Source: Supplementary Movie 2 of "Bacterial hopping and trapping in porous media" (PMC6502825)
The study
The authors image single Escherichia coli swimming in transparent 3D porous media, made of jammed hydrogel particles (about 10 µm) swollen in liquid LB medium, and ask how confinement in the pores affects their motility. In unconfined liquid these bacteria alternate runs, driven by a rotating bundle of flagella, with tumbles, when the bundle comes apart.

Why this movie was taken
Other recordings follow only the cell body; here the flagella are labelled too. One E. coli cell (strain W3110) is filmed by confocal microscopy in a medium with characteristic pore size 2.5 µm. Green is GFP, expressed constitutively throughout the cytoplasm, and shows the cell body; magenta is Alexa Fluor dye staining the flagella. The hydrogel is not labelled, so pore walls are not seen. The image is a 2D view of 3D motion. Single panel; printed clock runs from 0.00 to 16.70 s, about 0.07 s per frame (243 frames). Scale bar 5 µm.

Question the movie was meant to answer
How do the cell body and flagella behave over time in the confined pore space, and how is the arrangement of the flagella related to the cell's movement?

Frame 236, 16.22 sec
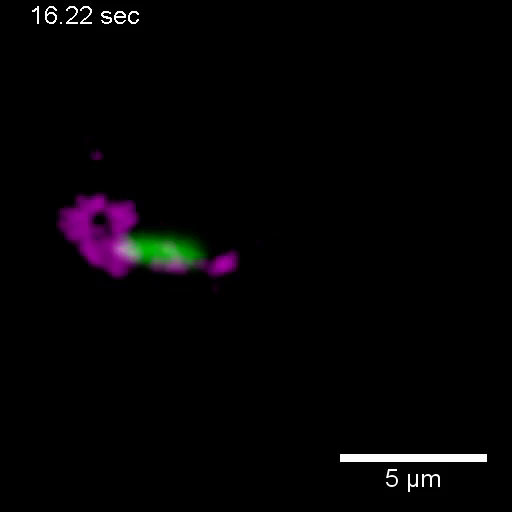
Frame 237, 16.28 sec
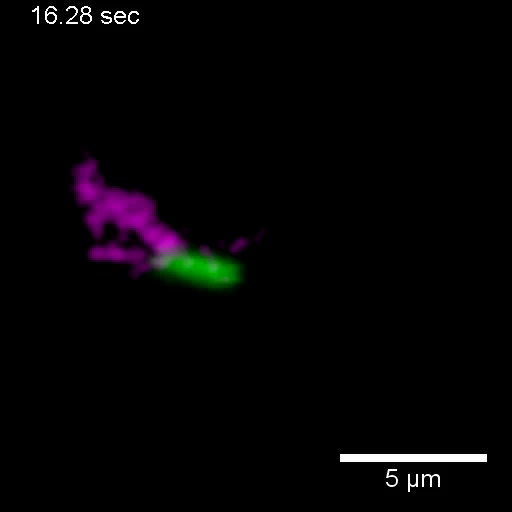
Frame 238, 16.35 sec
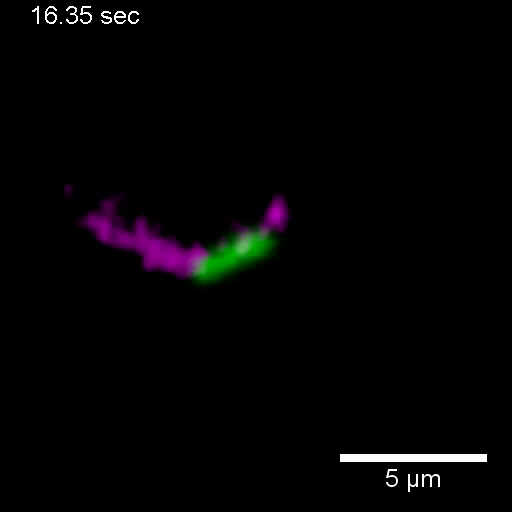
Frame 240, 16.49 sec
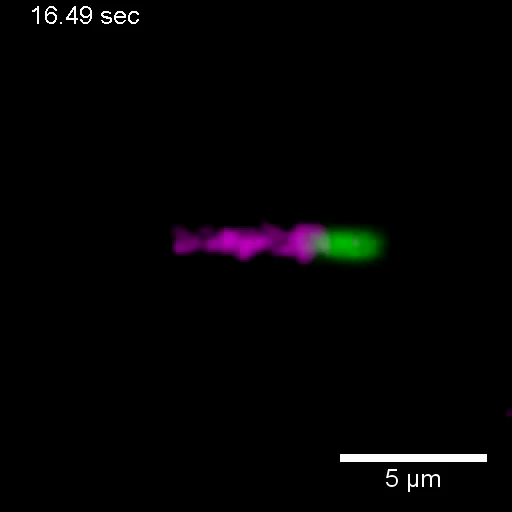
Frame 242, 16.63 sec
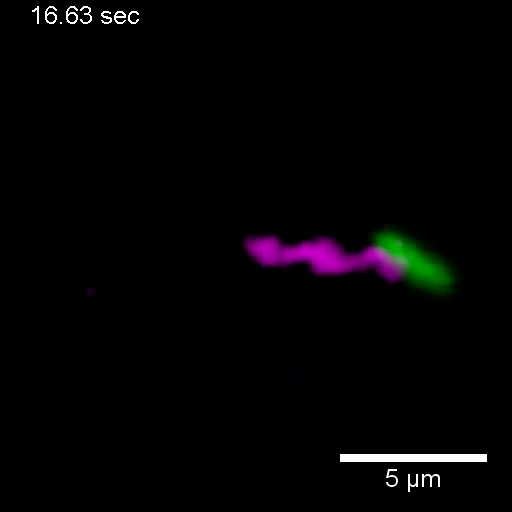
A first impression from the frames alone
The cell escapes by moving its flagella to the other pole and backing out, without turning its body. Frames: the trailing bundle is intact at 15.94 s, opens at 16.01 s and is gone at 16.08 s. Filaments then lie along both flanks, and by 16.22 s most extend past the pole that had been bare. The body has tilted but stays in place until it backs out, and it then runs with the old trailing pole leading. Known: in liquid, a tumble turns the body to a new heading, and the background describes only runs and tumbles. Reversal without turning has been reported for this strain in agarose (PMC7522084). Inference: in a pore too narrow for turning, moving the bundle to the other pole replaces the reorienting tumble, so the useful outcome is a reversal rather than a random new heading. The switch takes about 0.2 s, against about 0.5 s for passive roll-over in cells that cannot switch (PMC7326100). This favours motor switching but does not prove it.

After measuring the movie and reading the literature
Stuck bacterium swaps its flagella end and leaves
In both labelled cells filmed (2 of 2), a trapped E. coli moved its swimming filaments to the other end of its body in about 0.2 s and left with its former rear end in front, an escape already known for bacteria stuck in agar and in swarms.

The tests that would settle cause and function are missing: no pole marker, no cheY-deleted cells, no resolved filament rotation, no visible walls. One test could be run, and it went against the generalisation: in Movie 3, where entry is filmed, the exit track turns 80-118 degrees from the entry track and does not retrace it.

What is seen is clear. An E. coli cell sits trapped for 16 s with its bundle at its right pole. Only 1 of 231 trapped frames shows more than a trace of filament beyond the left pole. The bundle opens at frame 233; by frame 236 half of the flagellar signal lies beyond the left pole and by 237 about four fifths, at every threshold tried. Up to then the body tilts no more than 18 degrees per frame and keeps its length. It departs with its former rear leading at up to 29 µm/s, 146-164 degrees from where its nose had pointed. Details need correcting: the body had already moved about 1 µm by 16.22 s, and absence of signal at the old pole is not in itself diagnostic, since 21 of 231 trapped frames show it too.

A body flip is unlikely, because it would need nearly a half-turn in one 69 ms frame while filaments are seen spread along the body midway. Movie 3 repeats the exchange in 0.21 s, but there the body also turns by up to 53 degrees. So pole exchange is 2 of 2 events, and exchange with little turning is 1 of 2. That does not support a rule that reversal replaces the reorienting tumble; a wall-limited tumble could look the same.

Motor switching is the likely trigger, but untested here. In agar, 84 of 86 escapes of single-flagellum Salmonella followed a switch; cells without switching also reverse, more slowly.

The source paper prints this event in Fig. 3d and describes re-bundling 'in a different configuration', without naming the change of pole in the passages read. The kind of event was in print before: filaments flipping to the other side of the body free bacteria from dead ends in agar (PMC5703839). The same strain was later shown reversing out of agarose without turning (PMC7522084). What is left as new is two examples in jammed hydrogel.

One by-product remains: at frames 112-117 the bundle opens, re-forms at the old pole, and the cell stays about 8 s more. It is a single case, and incomplete reversals are already described.

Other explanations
1. End-for-end body flip, about 0.05 in Movie 2. It needs about 160 degrees or more within one 69 ms frame. Seen: at most 18 degrees per frame, constant projected length, filaments spread along the body midway and not turning as a rigid bundle. Against my reading: no pole marker, and GFP shape does not identify poles. In Movie 3 a flip between f24 and f25 would need 127 degrees against 53 without.
2. Passive roll-over without motor switching (PMC7326100), about 0.2. Same geometry; reported mean about 0.5 s, and in its small-rotation example filaments are at the head by 0.46 s. Only two events here, in another medium, so speed does not exclude it.
3. An ordinary tumble whose body rotation is limited by walls. Overlaps with the best explanation and is not separable from it: a reversal may be what a tumble looks like in a narrow space. Movie 3, with its sideways exit, fits this at least as well.
4. Imaging artefact (fast rotation sampled at 69 ms, offset between colours), below 0.03. The left fraction rises once, stays high to the end (7 frames), is threshold-independent, and matches the motion.

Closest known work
Nearest: PMC5703839 (opened; 2017, before the source paper). Labelled filaments in 0.3% agar: cells stuck in dead ends escape when the filament swings to the other side of the body after a CCW-to-CW switch, sometimes with body orientation kept and direction reversed; incomplete reversals are described. Same: porous trap, filament flip, about 0.2 s. Differs: mainly single-flagellum Salmonella; E. coli HCB1737 only under 'Other observations'. Left as new: the same kind of event in multi-flagellated W3110 in jammed hydrogel, 2 events.
PMC7522084 (opened): W3110, the same strain, escapes from 0.2% agarose by 180-degree reversals without body reorientation (histogram n = 183 angles). Differs: the escapes were followed without labelled flagella in the passages read.
PMC7326100 (opened): labelled E. coli in swarms; jammed cells reverse as filaments roll to the head even without cheY; cites Turner 2010 for wild-type normal-to-curly reversals. Differs: agar surface.
PMC12205082 (opened): P. putida in agar, direction changes peak at 180 degrees. Differs: polar flagella.
PMC8648790 (opened): simulated run-reverse polymers in porous media. Differs: no flagella.
Turner 2010 and Cisneros 2006: not opened, known only through the papers above.

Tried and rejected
- GFP profile asymmetry and edge sharpness as a natural pole marker: not discriminating.
- Foreshortening as a sign of an out-of-plane flip: length constant to f238.
- Loss of signal at the trailing pole as a marker of unbundling: rejected, 21 of 231 trapped frames fall below 0.12.
- Retracing of the entry path in Movie 3: came out negative, turn 80-118 degrees.
- Duplicate frames: none flagged.
- Movie 1 as a test: no flagella label.
- Loop radius as proof of a coiled (CW) filament: similar radii at f233-234, partly from gaps between filaments and body.
- Fig. 3c upturn near pi as evidence of reversals: rejected because of SI Fig. 9.

